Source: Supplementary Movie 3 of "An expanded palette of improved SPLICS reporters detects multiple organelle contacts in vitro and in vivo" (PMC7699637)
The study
The authors build split-GFP reporters (SPLICS) of places where two organelles lie close together, and test them in cultured cells, rodent neurons and living zebrafish embryos. One non-fluorescent GFP fragment is put on each organelle; green fluorescence appears where the fragments meet and reassemble.

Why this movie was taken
It is part of the time-lapse imaging in live animals. A living, anaesthetised zebrafish embryo (s1102t:GAL4 line), 24 hours post fertilization and mounted in agarose, was injected with a plasmid encoding DsRed and the short-range (about 8–10 nm) ER–mitochondria reporter. Green: reassembled GFP at ER–mitochondria contacts. No red channel is visible in the frames supplied. It is a single-panel, high-magnification inset from Movie 1, showing axons of Rohon-Beard sensory neurons, by confocal microscopy. The methods give 12–18 s between frames and 10 min in total for representative recordings; the exact interval of this file is not stated. No clock or scale bar is visible.

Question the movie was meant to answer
Where is the contact-site signal along the axons, and what, if anything, happens to its position and appearance over time?

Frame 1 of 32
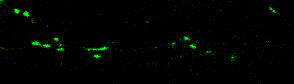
Rohon-Beard cells are the embryo's early touch-sensing neurons, and their long, thin axons rely on mitochondria spaced far from the cell body for local ATP and calcium buffering. In other neurons, the ER runs through the axon as a nearly continuous network of fine tubules, while mitochondria are separate units that kinesin and dynein carry along microtubules or that stay docked. Where the two membranes are tethered, they exchange calcium and lipids, and ER tubules can mark sites of mitochondrial division. Here the reporter fluoresces only where ER and outer mitochondrial membrane come within about 8–10 nm, so it marks close appositions rather than whole organelles. The time-lapse asks whether these sites stay put, travel or change shape. Because the GFP fragments dissociate slowly once reassembled [PMC5988678], persistence alone will not prove that a natural contact is long-lived.

At this moment the contacts are sparse and discrete: compact spots, pairs and one drawn-out streak lie in rough lines with dark stretches between them. This fits contacts restricted to individual mitochondria, the streak probably being one elongated mitochondrion or several end to end. The signal cut off at the upper-left corner is not an axonal contact but the rim of a Rohon-Beard cell body, as the wider Movie 1 shows, and the pair just below it sits on the process leaving that cell. Without visible DsRed, the other axon paths are inferred from the lines of spots, and a single frame cannot separate docked from moving contacts.

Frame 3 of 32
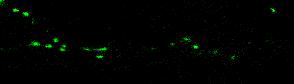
Most ER–mitochondria contacts hold their place over these two intervals (about half a minute if the methods' timing applies), so most of the mitochondria carrying them are probably docked. A few contacts creep a spot length or so along the axons. The second contact of the pair left of the streak draws away from its stationary partner, and the one beneath the streak and a faint one farther right shift the same way. Because neighbours stay put, embryo drift alone is unlikely. Between pauses, mitochondria in Rohon-Beard axons of older larvae run at roughly 0.6–0.7 µm/s [PMC6579510], so such small shifts look like slow or hesitant movements. Several neurons' axons probably overlap in this bundle, so anterograde and retrograde cannot be assigned here; only the process that leaves the cell body at the upper-left corner has a known direction.

The streak now has a weak stretch between two brighter segments. This favours patchy contacts along one mitochondrion, or two mitochondria end to end, over one continuous apposition. Fission is possible, but without a mitochondrial marker, and with signal this noisy, the gap does not show it.

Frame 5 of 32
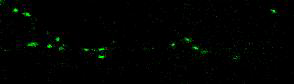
The axons now show one larger displacement among mostly parked mitochondria. A dim ER–mitochondria contact in the right-hand group stays in place for one interval, then appears more than a spot length closer to its brighter neighbour, with little signal left at its old position. A mitochondrion making a short motor-driven run, still carrying its ER contact, would look like this. At this sampling, loss of one weak contact and formation of another is also possible. The neighbouring contacts barely move, so embryo drift does not explain it.

The contact beneath the streak shifts back and then forward again, which suggests a mitochondrion jostling around a tether rather than travelling. The leftmost contact of the cluster near the streak lengthens away from the streak, and its centre slides about half a spot length the same way, while the lower contact of the close pair at the cluster's other end loses about two-fifths of its brightness.

The streak's weak stretch persists and widens, leaving two compact contacts. This strengthens the case for separate apposition patches, but fission remains unproven.

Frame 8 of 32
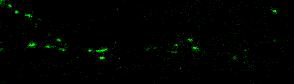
A mitochondrion carrying an ER contact is probably being hauled along the axon by motors. The dim contact in the right-hand group, which had just made a short jump, now continues in the same direction in two larger steps, passing below its brighter neighbours to the group's other side, then stalls. Successive moves in one direction make separate loss and formation of contacts less likely, and suggest an apposition can travel with its organelle. The neighbours largely stay put, so transport is selective.

On the process leaving the cell body, a second contact appears beside the first of the pair and moves toward the cell body, which is the retrograde direction. An apposition patch or mitochondrion may have split, or two overlapping ones separated.

In the left cluster, the second contact fades almost to nothing for one frame and is back at the same place in the next. A return this quick fits a brief focus change or noise better than loss of the apposition, and warns against reading other fading as separation.

In the streak, the weak stretch refills and the right part lengthens while the left contact edges toward it. That weakens fission at the earlier gap; shifting appositions or sliding mitochondria fit better.

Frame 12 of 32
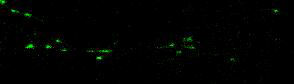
The mitochondrion tracked in the right-hand group probably moves bidirectionally. Its dim ER contact inches farther along its earlier course, pauses beneath a brighter neighbour for about one interval, then jumps back about twice as far in the opposite direction before nearly stopping. The earlier stall was therefore a pause before reversal. Mitochondria in Rohon-Beard axons of older larvae usually resume their original direction after a pause, but do make transient reversals [PMC6579510], which may reflect kinesin and dynein alternating on one cargo. The neighbour above also slides one way and partly returns, over a shorter distance, so I am less sure that the two spots keep their identities where they line up.

On the process leaving the cell body, the contact that had separated reaches the rim of the cell body and can no longer be told apart from it, while the rim there brightens. A mitochondrion has probably moved retrogradely to the base of the axon. The next contact creeps the same way while its partner holds.

The streak briefly becomes almost continuous, then its left end dims, again favouring shifting apposition patches over lasting division. Contacts in the left cluster stay parked.

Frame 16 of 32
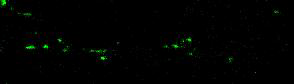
Two mitochondria carrying ER contacts probably pass each other in opposite directions within the right-hand group. The middle contact draws toward the streak, slowly for two intervals and then faster, compacting from a streak into a bright spot. The dim lower one moves steadily away from the streak, and they cross about midway. Opposite motion excludes embryo drift. The two stay on slightly separate lines, so they may lie in different axons; kinesin moving one and dynein the other would fit if the microtubules share polarity, but axons running in opposite directions would need only one kind of motor. The middle contact ends where it can no longer be separated from its parked neighbour, so overlap, joining or displacement are all possible. The lower contact is probably the one tracked earlier, since its position is continuous from frame to frame, though crowding leaves some doubt.

On the process leaving the cell body, the middle contact advances toward the cell body, then slips back slightly and dims. Its partner stays, with a faint extension toward the cell body in the last frame only.

The contact beneath the streak shifts forward, then parks; the streak's far end fades, again suggesting rearranging appositions. Most of the left cluster remains docked, with only its second contact creeping.

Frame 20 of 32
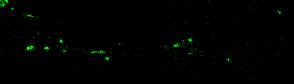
Most mitochondria carrying ER contacts are now parked, and only one makes a clear shift. The contact beneath the streak jostles in place for three intervals, then steps nearly a spot length away from the left cluster in the last one. The streak above it stays put, so this mitochondrion probably moved on its own, through a brief motor pull or slack in its tether. On the process leaving the cell body, the faint extension seen a moment ago is gone after one frame, and the drawn-out contact shifts by less than half a spot length away from the cell body, while the small contact nearer the cell body holds.

In the right-hand group, the dim lower contact stops after its crossing, and the faint one nearest the streak fades to about a third of its brightness without disappearing. Partial loss of apposition, bleaching or a focus shift could explain the fading.

The streak turns nearly continuous, then patchy again, with its ends in place, so these gaps could be rearranging appositions or noise in a weak signal, and are poor evidence for fission. The leftmost contact becomes rounder without travelling, perhaps because its mitochondrion shortens or turns.

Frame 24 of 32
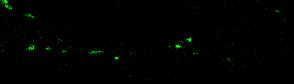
The mitochondrion beneath the streak has probably left its docking site and is now being carried along the axon. Its ER contact moves away from the streak in every interval, in fairly even steps, covering about two spot lengths without reversing. It stays bright, drawn out along the axon partway through and compact at the end, so the apposition appears to travel with its organelle. The streak does not follow, which rules out embryo drift. Slack in a tether, suggested earlier, now looks less likely than slow motor transport.

The nearer isolated contact at the far right reverses: it edges toward the right-hand group for two intervals, then moves back out. It dims as it turns, as does the parked upper one at the far right, but both can still be found. The upper contact of the left cluster's close pair fades and is almost gone by the end. The bright right-hand pair keeps its signal, so uniform bleaching is a poor explanation; loss of apposition or movement out of focus could explain the fading. On the process leaving the cell body, the small contact creeps up to the cell body's rim, where its apparent brightening may come partly from overlap with the cell body's own signal.

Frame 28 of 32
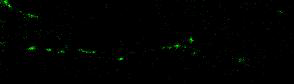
ER–mitochondria contacts are moving both ways, probably because different mitochondria engage opposing motors, lie in axons of opposite orientation, or pause at different times. The streak, parked until now, shifts about half its length toward the left cluster. Its leading end extends first, its trailing end then withdraws, and it slows in the last interval. Stretching followed by catch-up fits an elongated mitochondrion being pulled from its front, though new apposition ahead and loss behind could look similar. Meanwhile the contact beneath it slows to less than half its earlier pace, almost pausing for one interval, and gains only about one spot length in the other direction. The nearer isolated far-right contact, having reversed, now runs steadily away from the right-hand group, covering more than two spot lengths. Drift cannot explain these opposite moves.

On the process leaving the cell body, a small contact leaves the cell body's rim, quickly at first, then slows near the drawn-out contact and fades. This is anterograde movement, either by the contact that had just reached the rim or by another emerging from the cell body. In the right-hand group, a thin row of contact signal grows from the lower bright contact toward the streak, perhaps a mitochondrion separating from overlap or a lengthening apposition.

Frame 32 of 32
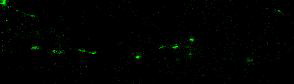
The mitochondrion beneath the streak speeds up again after nearly pausing. Its ER contact moves away from where the streak lies in every interval, about three and a half spot lengths in all and roughly four times its recent pace, slows slightly at the end, and now lies closer to the right-hand group. Since leaving its docking site it has covered most of the width of a nearby cell body. This is the movie's longest one-way run, with slow and fast phases, and the best evidence that motors can carry a mitochondrion with its apposition intact, although poorly reversible GFP reassembly may help hold it together. The streak has stopped, again showing two bright segments with both ends in place.

In the left cluster, the second contact slides into the third and they become one dim patch. This could be meeting, overlap or fusion of mitochondria, which contact signal alone cannot distinguish. The leftmost contact creeps the same way.

In the right-hand group, the thin row resolves into a separate contact, favouring separation over one lengthening apposition. The nearer far-right contact takes one large step farther out, then slows to a creep. Overall, contacts remain sparse and discrete: many are docked, while others travel in either direction.

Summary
In these sensory axons, ER–mitochondria contacts behave as small, separate sites that mostly stay docked, while a few move, probably because motors carry their mitochondria. Times assume 12–18 s per frame, giving 6–9 min in total. Over frames 1–5 (the first minute or so), most contacts held their place and a few crept. Over frames 5–12 (about 1–3 min), a dim contact in the right-hand group jumped, paused and reversed, while a contact near the cell body at the upper-left corner moved up to that cell body. Over frames 12–16 (about 2–4.5 min), two contacts in the right-hand group seemed to pass each other. Over frames 16–20 (about 3–6 min), motion was limited to short shifts. From about frame 20 (roughly 4–6 min), the contact beneath the streak left its place and moved one way to the end, nearly pausing around frames 25–28 and then speeding up. The nearer far-right contact reversed at about frame 22, and the streak shifted toward the left cluster (frames 24–28) and stopped. Some contacts faded, and two in the left cluster became one patch. I infer mitochondria, ER and motors from the contact signal alone.

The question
Partly answered. The contact signal lies in sparse spots and short streaks along inferred axon paths, with dark stretches between (frames 1, 5, 16, 24 and 32). Many contacts stay near their starting place, while others move either way, creeping, pausing or running. The clearest travellers are the contact beneath the streak (frames 20–32) and the nearer far-right contact (frames 20–32); the streak's opposite shift (frames 24–28) excludes simple embryo drift. This mix fits later work with the same reporter in Rohon-Beard axons, where about 14% of ER–mitochondria contacts were motile, averaging about 0.18 µm/s [PMC11950385]. Contacts also lengthen, compact, break into patches, fade, and meet or overlap. The movie cannot show whether contacts form or dissolve, because fading may reflect focus or bleaching (one contact nearly vanished for a single frame and returned), and reassembled GFP is poorly reversible [PMC5988678]. Direction relative to the cell body can be read only on the process leaving the cell at the upper-left corner, where contacts moved retrogradely (frames 6–10) and anterogradely (frames 24–27); elsewhere axons of several neurons probably overlap. Calibrated speed cannot be given.

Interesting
First, the contact beneath the streak stays compact and bright through its run, so an apposition may survive transport, with ER dragged along or tethers re-forming on the way. I am fairly sure of the movement, but not of natural tether stability. Imaging mitochondria and ER together with a reversible contact reporter would test this.

Second, neighbouring contacts move oppositely, and some reverse: the isolated far-right contact does so without crowding (frames 20–28), and one in the right-hand group probably does (frames 5–16). Kinesin and dynein may act in turn on one mitochondrion. I am fairly sure of the far-right reversal and less sure of the crowded one; opposite motion of neighbours could also come from axons of opposite orientation. Faster imaging with photoactivated mitochondria, axon orientation marked, and kinesin-1 or dynein disrupted would test it.

Third, the streak repeatedly becomes patchy and refills, then moves front first (frames 24–28). Appositions may rearrange along one elongated mitochondrion, which may stretch as it is pulled; two mitochondria end to end, or noise, could look similar. My confidence is low. A matrix marker with super-resolution imaging, plus Drp1 inhibition, would separate these from fission.

